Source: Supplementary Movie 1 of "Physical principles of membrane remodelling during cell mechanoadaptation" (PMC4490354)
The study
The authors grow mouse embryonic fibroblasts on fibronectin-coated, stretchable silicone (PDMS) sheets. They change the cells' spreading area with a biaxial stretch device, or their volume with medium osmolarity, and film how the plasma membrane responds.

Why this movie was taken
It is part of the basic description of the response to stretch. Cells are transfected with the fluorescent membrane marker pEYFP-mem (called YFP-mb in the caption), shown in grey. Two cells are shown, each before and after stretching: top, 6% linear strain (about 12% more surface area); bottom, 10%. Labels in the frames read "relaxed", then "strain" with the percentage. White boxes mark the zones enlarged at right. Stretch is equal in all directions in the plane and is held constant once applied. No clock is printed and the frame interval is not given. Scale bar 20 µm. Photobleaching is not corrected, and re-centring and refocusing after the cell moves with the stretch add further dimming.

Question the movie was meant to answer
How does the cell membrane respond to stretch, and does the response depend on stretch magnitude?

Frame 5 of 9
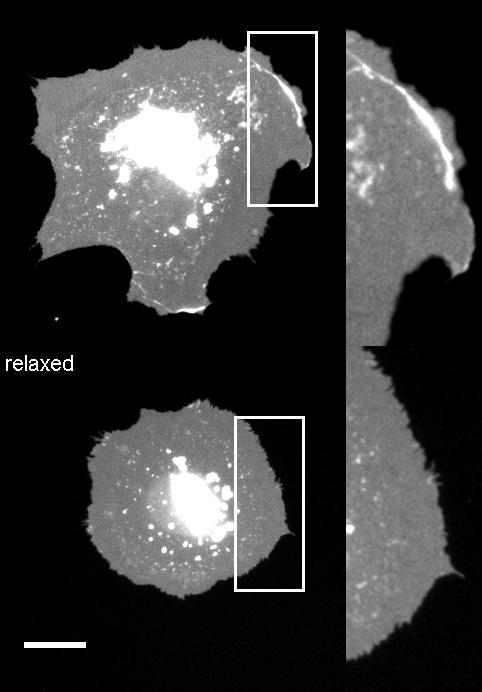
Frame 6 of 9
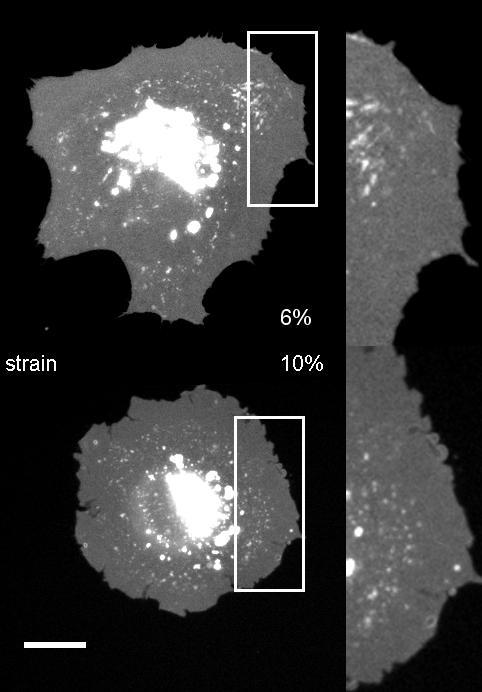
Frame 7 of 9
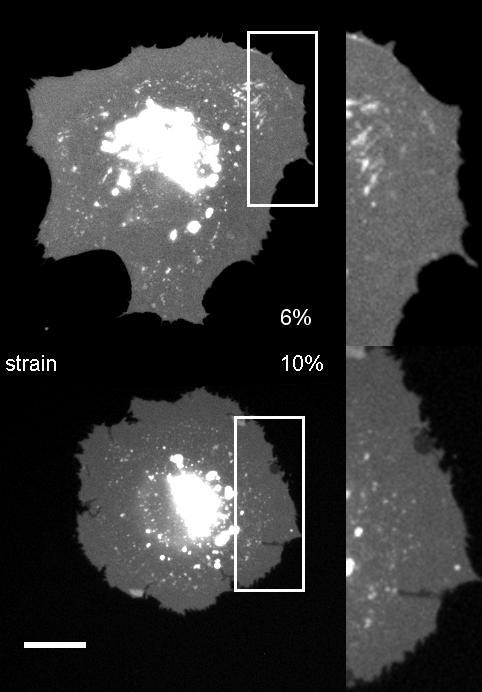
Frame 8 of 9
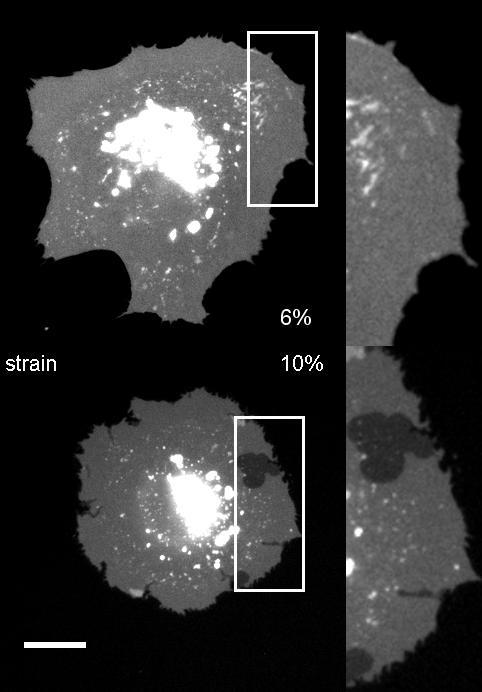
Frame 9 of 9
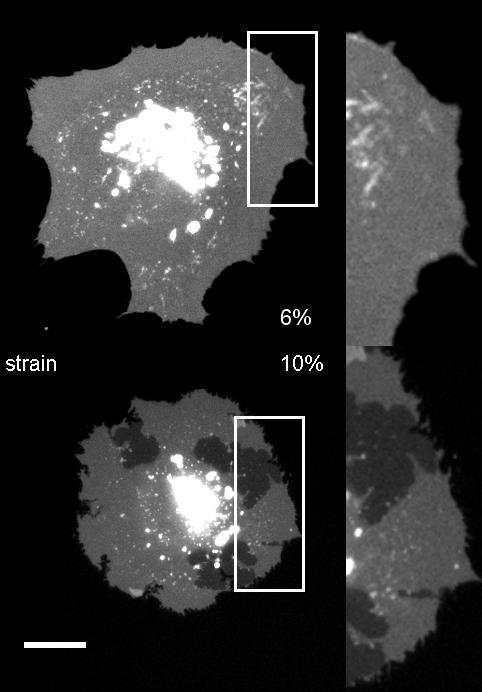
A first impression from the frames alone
Failure is delayed and its area grows faster with each interval although strain is constant. Seen: no large opening is present in the first strained frame; open area is then roughly 10, 110 and 480 µm² in frames 7, 8 and 9 (earlier estimates), while the outline barely changes. Inference: this looks like slow nucleation then growth, as in creep failure, not a threshold crossed at the moment of stretch. Each opening in a sheet still held at its edges should release tension and slow later growth, so continued growth at separate sites suggests that tension is replenished by contractility or adhesion to the sheet, or that cortex and repair capacity are being lost. Light damage is an alternative.

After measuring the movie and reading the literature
Stretched cell's membrane tears open over seconds
In one fibroblast held at 10% stretch, small edge cracks are visible in the first stretched image, and over the next half minute (timing inferred from a figure) rounded openings appear one after another until about a sixth of the footprint has lost half its membrane signal, probably because one of its two membrane sheets has torn.

A fibroblast on silicone was stretched by 10% and held. Does its membrane fail at once, or later and ever faster? Everything below rests on one torn cell and four strained frames.

The observation holds. Open area is 14, 40, 156 and 657 µm² in frames 6 to 9, gaining more each interval at five of five thresholds. The five relaxed frames and the 6% cell show no deep opening. The outline shrinks by 5%.

One correction: the first strained frame is not intact. Thin cracks, absent just before stretch, already notch the margin, and that frame follows some seconds of refocusing. Cracking is prompt; the large openings are late. By position, five of six newly seen openings start within about 3 µm of the margin, but only one of three main sites overlaps a notch the detector found. Fig. 1a puts the frame-9 pattern at 30 s.

Nine of nine measured openings keep 42-55% of local brightness, fitting loss of one of two stacked sheets. That it is the upper sheet is less sure: puncta vanish where openings arrive from frame 8 to 9 (5 of 13 kept, against 40 of 55), but not from frame 7 to 8 (3 of 4 kept).

Why does growth accelerate? I first thought a steady front explained it. A further test went against that: without a neighbouring lobe that had joined it, the right opening slows, its equivalent radius growing 3.9 then about 2.2 µm, and a third of its edge barely moves. The lower site speeds up. Most late gain comes from new or late lobes. So the first reader's staggered nucleation stands, and slowing after relief is visible at one of three sites. Replenished tension is possible but not shown: if the sheet is anchored at many points, relief may stay local. Cortex loss, repair failure and contractility are untested. Light alone is unlikely, since unstretched frames, 6% cells and long movies show no openings, yet doses are not matched.

The paper reports tearing within 3 min at constant stretch, prints this cell at 0 and 30 s, and plots tearing against strain in 70 cells. I found no kinetics in its text or supplement. The nearest outside work opened is floral rupture of one sheet in supported double bilayers; vesicles under constant tension also wait at random, then burst fast. Movie 2's lysis differs, with a bright rim.

Verdict: a real, partly reported event. What remains new is small: lobe-by-lobe, apparently single-sheet spread in one living cell.

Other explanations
1. Tension actively replenished by contractility or adhesion, 20%. For: serrated margin, outline shrinks 5%, late lobes at separate sites, lower site speeds up. Against: not required if relief is local. Untested.
2. Progressive loss of cortex or repair capacity, 20%. Would explain late lobes. No actin or calcium marker in this cell; untested.
3. Light damage alone, 5%; light as a contributor with stretch, 15%. Against as sole cause: no openings in the 5 relaxed frames or the 6% cell, none seen in cells filmed for 41-126 frames, and tearing rises with strain in Fig. 1e. Doses are not documented as equal and no stretched, unilluminated cell is shown.
4. Display, bleaching or focus artefact, under 3%. Sharp-edged, persistent, local openings, also printed in Fig. 1a.
5. Opening through the whole thickness, 5%. 9 of 9 openings keep 0.42-0.55 of signal; only edge notches approach background.
6. Further creep of the silicone, 3%. The outline does not grow after frame 6.

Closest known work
PMC4490354 (source, opened): same cell; delayed tearing at constant stretch and its strain dependence. Left as new: counts and areas per frame, cracks at t=0, half brightness, lobe-by-lobe spread.
PMC5102442 (opened, passages), the nearest outside paper: floral and fractal ruptures of only one sheet in supported double lipid bilayers, circular pores merging into lobed ones over tens to hundreds of seconds, with pinned points and a comparison to cytoskeletal anchoring. Same: lobed, one-sheet, seconds-scale. Different: lipid only, no stretched living cell. It cites Gözen et al. 2010, not opened.
PMC9040846 (opened, passages): vesicles rupture after random waits under constant tension, rate rising with tension. Same: waiting under load. Different: after nucleation the pore opens very rapidly.
PMC11527205 (opened, passages): stretch-induced rupture of adherent cells tuned by NINJ1; dye entry and YFP quenching, no growing openings in the passages read.
PMC10959525, PMC5490010 (listing only): tunnels through whole cells.
What is left as new is one cell's lobed, apparently single-sheet rupture under held stretch.

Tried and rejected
AGAINST MY EARLIER READING: constant front speed (right site) fails without the joined lobe, and the lower site speeds up. Openings starting at frame-6 notches: only 1 of 3 main sites overlaps a detected notch (thin cracks seen by eye are missed by the detector). Puncta loss: present in frame 8-9, absent in 7-8.
A match between open area (17%) and imposed excess area is dropped: it used nominal strain (21% area), whereas the measured footprint grew 28% (3141 to 4032 µm²), giving 22%.
Fate of the lost membrane: no brighter rim, 86-87 at 1.2-6 µm outside. Peripheral signal falls 12.6% in frame 8-9 but also 11% in 6-7, when little opened, so it is no clean mass balance.
Maximum front distance (11, 14 µm) rejected: includes new lobes.
First segmentation had blocky box fills. Movie 2 lysis area has a constant offset of about 3,360 px; only increments used.

